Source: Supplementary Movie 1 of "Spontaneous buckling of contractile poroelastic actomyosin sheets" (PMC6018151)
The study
The authors work with purified proteins, not cells. They mix actin monomers (5 µM, from rabbit skeletal muscle), clusters of the motor myosin II (16.7 nM), the actin cross-linker fascin (280 nM) and ATP. A drop of the mixture is sealed in a thin chamber with coated, non-sticking surfaces, and they film how the material organises itself and what mechanical behaviour it shows.

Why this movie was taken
It is part of the basic description of the system, covering the early period after mixing at high magnification. Single panel, top view, fluorescence microscopy, greyscale. Only actin is visible (labelled with Alexa-Fluor 488; brighter means more actin); myosin and fascin are present but not shown. The printed clock runs from 00:00 to 02:41 (min:s), 28 frames, about 6 s apart on average. Imaging starts within 1–2 min of mixing, so clock zero is probably not the moment of mixing. Scale bar 99 µm; the field is about 0.8 mm wide.

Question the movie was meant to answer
How is actin distributed across the field, and does that distribution change over the first minutes after mixing, and if so when and how?

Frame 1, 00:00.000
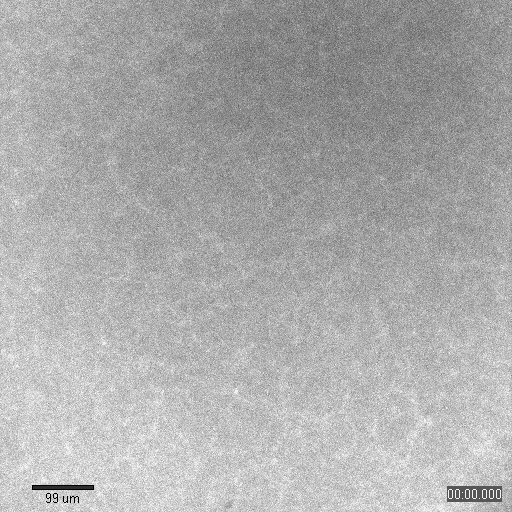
Purified actin here is probably assembling into a motor-driven network. Once mixed into polymerising conditions, monomers nucleate and elongate into polar filaments. Fascin, at about one per 18 actins, packs filaments into stiff, typically parallel bundles and connects them. The myosin II clusters carry many heads, so each can grip several filaments at once and, burning ATP, walk toward their barbed ends, sliding them past one another. In other actomyosin gels, enough connectivity lets this local sliding add up to contraction over long distances, while too little leaves filaments merely rearranging or gathering into separate clumps. The movie asks whether, and when, these activities redistribute actin; the non-sticking walls should leave the material free to move.

At clock zero actin is spread almost evenly, with no distinct bundles, open pores or dense foci. Monomer and filament carry the same label, so this evenness cannot say how much has polymerised. Faint cloudy mottling and a few weak, wispy streaks, clearest in the close-up, hint that filaments have begun to associate into thin bundles, though they barely rise above the noise. The broad brightness gradient across the field probably reflects uneven illumination, so I would not read it as an actin gradient.

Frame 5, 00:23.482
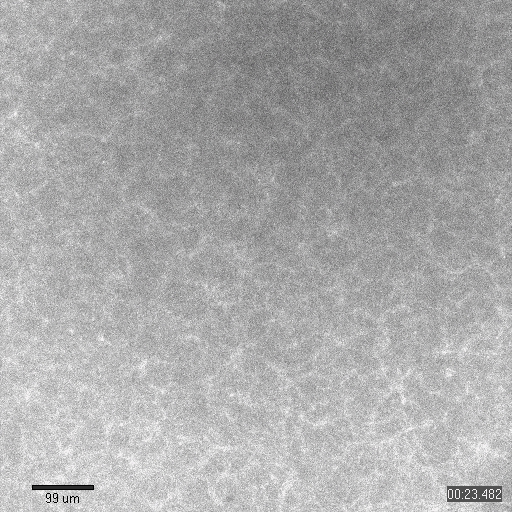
Actin is gathering locally into thin strands, while its distribution across the whole field stays even. The earlier mottling has gradually sharpened into a faint, irregular mesh of wisps with slightly dimmer gaps. Some strands now run for roughly 100 µm or more, far beyond the usual length of a single filament, so each must contain many filaments joined along their length. Polymerisation alone would barely change the pattern at this magnification. Fascin is probably zipping growing filaments into bundles, with myosin clusters perhaps helping to draw them together, though a small focus shift could add some contrast.

The mesh remodels gradually rather than from moment to moment. Roughly half to two-thirds of the fine pattern present at clock zero is still recognisable 23 s later, although noise makes single wisps seem to flicker. A loosely connected mesh reshaped by motors, thermal motion and growing filaments could behave this way, and actin alone cannot separate them. The mesh as a whole stays in place to within about 2 µm and its spacing does not shrink, so there is no sign yet of contraction over long distances.

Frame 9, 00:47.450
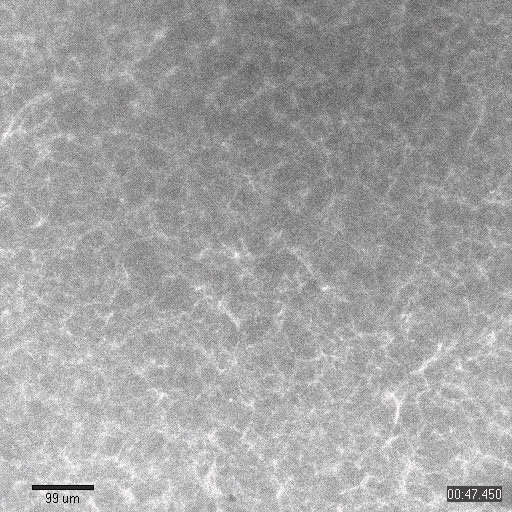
Actin is now coarsening from a faint mesh into a network of distinct bundles, as filaments leave the spaces between strands and pack into fewer, thicker ones. Bundles tens of micrometres long stand out across the field, several meeting at branched junctions, while the gaps have dimmed. The change is gradual, with the sharpest bundles emerging after about 00:35. Fascin is probably locking neighbouring filaments together while myosin clusters pull strands into contact and merge them. In other fascin gels, bundles form first and myosin then rearranges them [PMC3388086]. Actin alone cannot divide the credit here, and continued polymerisation may supply more filament.

A few bundles have become durable. One short bundle, faintly visible by about 00:30, thickens and stays nearly in place, and others persist over the last two frames. The finer mesh around them still remodels: only about half of its pattern survives 24 s, no more than before, so the network as a whole has not yet become longer-lived. Neighbouring bundles show no shared inward motion; the mesh creeps together by only about 6 µm with its spacing unchanged. Redistribution therefore remains local: actin has become patchy at the scale of the mesh, yet still spans the whole field.

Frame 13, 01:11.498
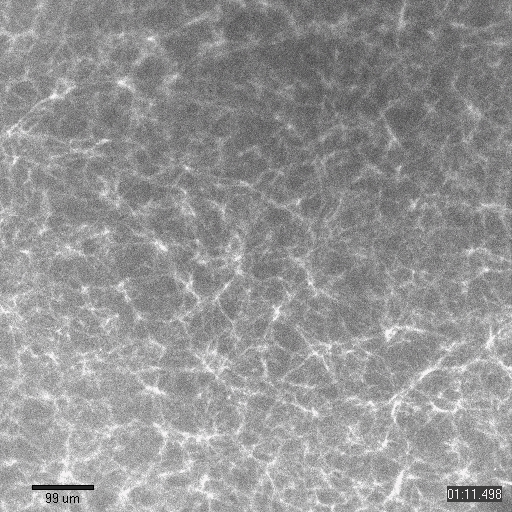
Actin bundles are now starting to join into longer, branched assemblies throughout the field. In the lower right, an oblique bundle and a short branched one begin to bridge by about 00:53, and by 01:11 they form one curved cable of well over 100 µm that links to neighbouring strands. Elsewhere, bright junctions with several strands radiating from them now separate clear, dim, polygon-like gaps, so more of the visible actin lies in bundles. Myosin clusters are probably reeling in loose filaments and drawing bundle ends into contact, where fascin can hold them together. Filament growth could also bridge gaps, and a focus change might sharpen some strands.

Large bundles persist from frame to frame while finer links still form, shift or vanish. Apart from the cable, few continuous bright paths reach 100 µm, so a field-wide connection is not yet visible, although fainter links may exist. Some strands run straight between junctions, which would fit tension but does not prove it. Mainly after about 01:00, nearly the whole mesh shifts together by about 10 µm, toward the lower left, with its spacing unchanged to within 1%. That is drift or slow flow rather than contraction, so coarsening remains local.

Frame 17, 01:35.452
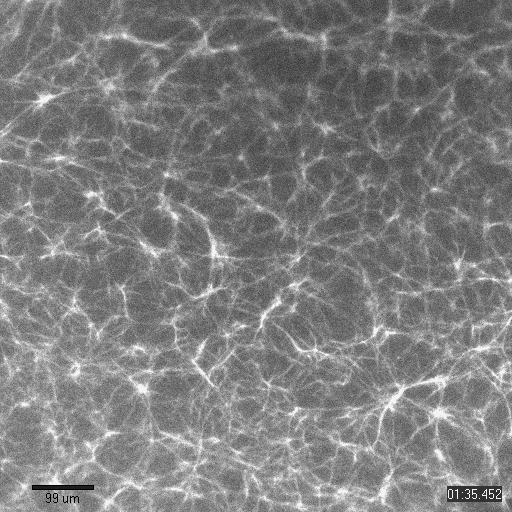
Actin is now being gathered inward at junctions, so the network is condensing locally as well as linking up. Next to the thick curved cable, a short hooked bundle draws into a compact star by about 01:29, and the cable itself thickens into an elongated node with many strands radiating from it. Myosin clusters walking toward barbed ends probably reel filaments into these nodes, with fascin holding them there. Simulated actin–myosin bundles collapse into similar asters with barbed ends at the centre [PMC6615854], but actin alone cannot show polarity here.

The haze between bundles falls steadily while strands sharpen, even in the dimmer region where few stood out before. Filaments are therefore probably leaving the gaps, though bleaching, focus or display scaling could exaggerate this. Nearly the whole mesh also slides leftward by about 15–30 µm, at up to about 1 µm/s. Most regions move alike and the area between them changes by only about 1%, so most of this motion is drift or flow rather than pulling. Only in the last 6 s does the spacing begin to shrink, by just under 1% in area, a first hint that bundles far apart are being drawn together.

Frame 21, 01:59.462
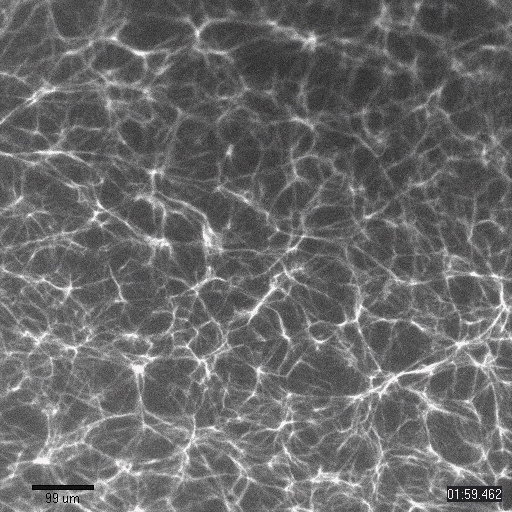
The actin network has begun to contract as a whole, while its bundles seem to pull on one another and stretch some nodes that had just gathered. Junctions near the bottom of the field move up by about 20–30 µm while those near the top barely rise. Separated junctions therefore end about 5% closer down the field and 2% closer across it, and the area they enclose falls by about 6%. The shrinkage quickens through the interval, from about 1% to 2% of area every 6 s. The shared leftward drift continues but slows, and drift alone cannot bring junctions together. Converging flow could contribute, but myosin pulling through fascin-held links is the likelier cause.

Locally, the compact star beside the thick cable loosens after about 01:47 and is drawn into a splayed set of strands by 01:59. The elongated node thins into a longer, straighter cable, joined to the bundles at the right edge. The inward gathering was therefore temporary at these nodes. A straight strand also joins this cable to the branched bundle above. Tension across the network could explain this, though bundle sliding or link breakage could also open a star. The gaps keep darkening across the field as bundles sharpen, with the same caution about bleaching, focus and display, and bundles still fill the field.

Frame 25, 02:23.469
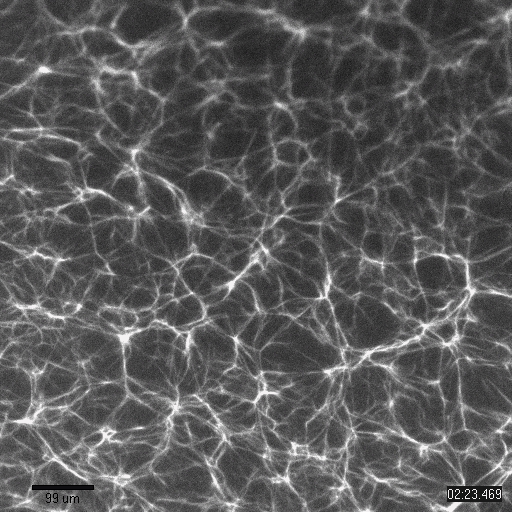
The actin network keeps contracting as one connected whole, now at a steady rate of about 2% of its area every 6 s. Nearly all junctions move up and leftward at about 2 µm/s, by roughly 20–35 µm near the top of the field and about 60 µm toward its lower edge. Because distant parts move faster, well-separated junctions end about 4–5% closer both across and down the field, and the area between them falls by about 9%. The shortening is thus nearly equal in the two directions, as expected if many randomly oriented bundles shorten together. Simple drift would carry everything equally, although converging flow could still add to it. Motion appears directed toward a region at or beyond the upper edge, but drift superimposed on the contraction shifts that apparent centre, so the true centre cannot be placed.

Myosin clusters are probably shortening many bundles at once, and fascin-held links let these small contractions add up across the network. Most junctions keep their neighbours as they move, while haze in the pores keeps fading. Bundles still fill the field because others enter from the lower and right edges, including a thick cable, so a gathering network can still look field-wide.

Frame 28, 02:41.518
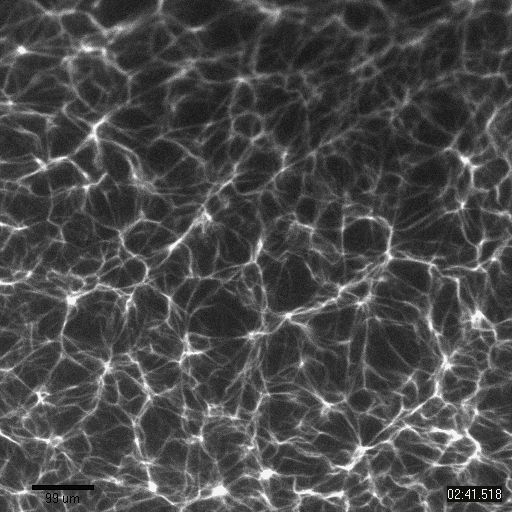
The actin network's contraction is accelerating as it continues to move as one connected sheet. Area shrinkage rises from about 2% to 5% every 6 s. Junctions travel about 40–50 µm near the upper left and 140–170 µm toward the lower right in 18 s. The junction at the right end of the thick cable speeds up at each step, from about 5 to 10 µm/s. The shortening has become strongly directional: junctions separated from upper left to lower right end about 12–14% closer, while those separated from lower left to upper right keep almost the same distance. The sheet is therefore being drawn together mainly along its direction of travel, with about 13% of its area lost.

Most junctions keep their neighbours, and the large pores survive while their haze dims, so fascin-held links probably transmit myosin's pull without wholesale tearing. Growing connectivity and motor engagement could explain the acceleration, though converging flow may contribute. Thick, branched bundles and bright nodes enter from the lower and right edges, perhaps from more compacted outer network.

Actin thus goes from near-uniform to bundled by about 00:35–00:50, joined into longer cables by 01:11, drifting together from about 01:00, and contracting from about 01:30–01:40. The destination remains out of view.

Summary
Purified actin goes from a near-even distribution to a connected, contracting network in under three minutes. At 00:00 only faint wisps stand out. By about 00:35–00:50 filaments have gathered into distinct bundles, probably cross-linked by fascin and drawn together by myosin clusters. By 01:11 some bundles have joined into cables over 100 µm long, and the haze in the pores fades as strands sharpen. From about 01:00 the mesh also drifts leftward as a block, without changing its spacing. At 01:35 some nodes gather filaments into star-like foci, and by 01:59 some of these are stretched out again, as if bundles were pulling on one another. Contraction emerges at about 01:30–01:40: the area between junctions shrinks by about 1% every 6 s at first, 2% by 02:00 and 5% by 02:41. Between 01:35 and 02:41 that area falls by about a quarter. Myosin sliding, transmitted through fascin-held links, is the likely cause. Neither protein is visible, so their roles are inferred.

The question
Actin starts nearly uniform and does redistribute, in two overlapping stages. Locally, it condenses into bundles by 00:47, then into a mesh with dim pores by 01:35. Over longer distances, the mesh begins shortening at about 01:30–01:40 and accelerates after 02:23. The movie answers the local part clearly: contrast between strands and gaps rises smoothly about tenfold. How much actin moved is less certain, because overall brightness more than halves and bleaching, focus or display scaling may share in the pore dimming. It answers the large-scale part only partly: bundles fill the field throughout, while the drop's edge and the contraction centre are out of view, so whole-drop distribution is unknown. Uneven illumination limits density estimates, and times count from imaging, not mixing.

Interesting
Connection and contraction rise together. At 01:11 continuous bright paths rarely exceed 100 µm; by 01:59 they reach several hundred, and the mesh is already shrinking. The network may need a threshold of connectivity or motor engagement. The shared timing is fairly clear, although faint links escape detection; the cause is uncertain. In other gels, actomyosin without a cross-linker did not contract [PMC3388086]. Varying fascin and myosin separately would test it. In a companion movie from this study, labelled myosin clusters sit on locally brighter actin, which fits motors in bundles and nodes, though light leaking between channels is not excluded.

Some nodes form and are then pulled apart. The star beside the thick cable is compact by about 01:29 and splayed by 01:59, as contraction of the whole mesh begins, suggesting that local gathering competes with network tension. I am moderately confident. Laser-cutting attached bundles should let a node stay compact or recoil if tension opens it.

Shortening changes direction. It is mainly vertical at first, nearly equal in all directions until 02:23, then almost entirely along the upper-left to lower-right line of travel. Thick bundles and bright nodes then enter from the lower and right edges. This field may lie off-centre, with a more compacted outer network arriving; a companion low-magnification movie shows another gel contracting inward from its boundary with a brighter rim. The directions are clear; the explanation is a guess. Low-magnification imaging of the same drop, with tracer beads to separate solvent flow from network motion, would test it.

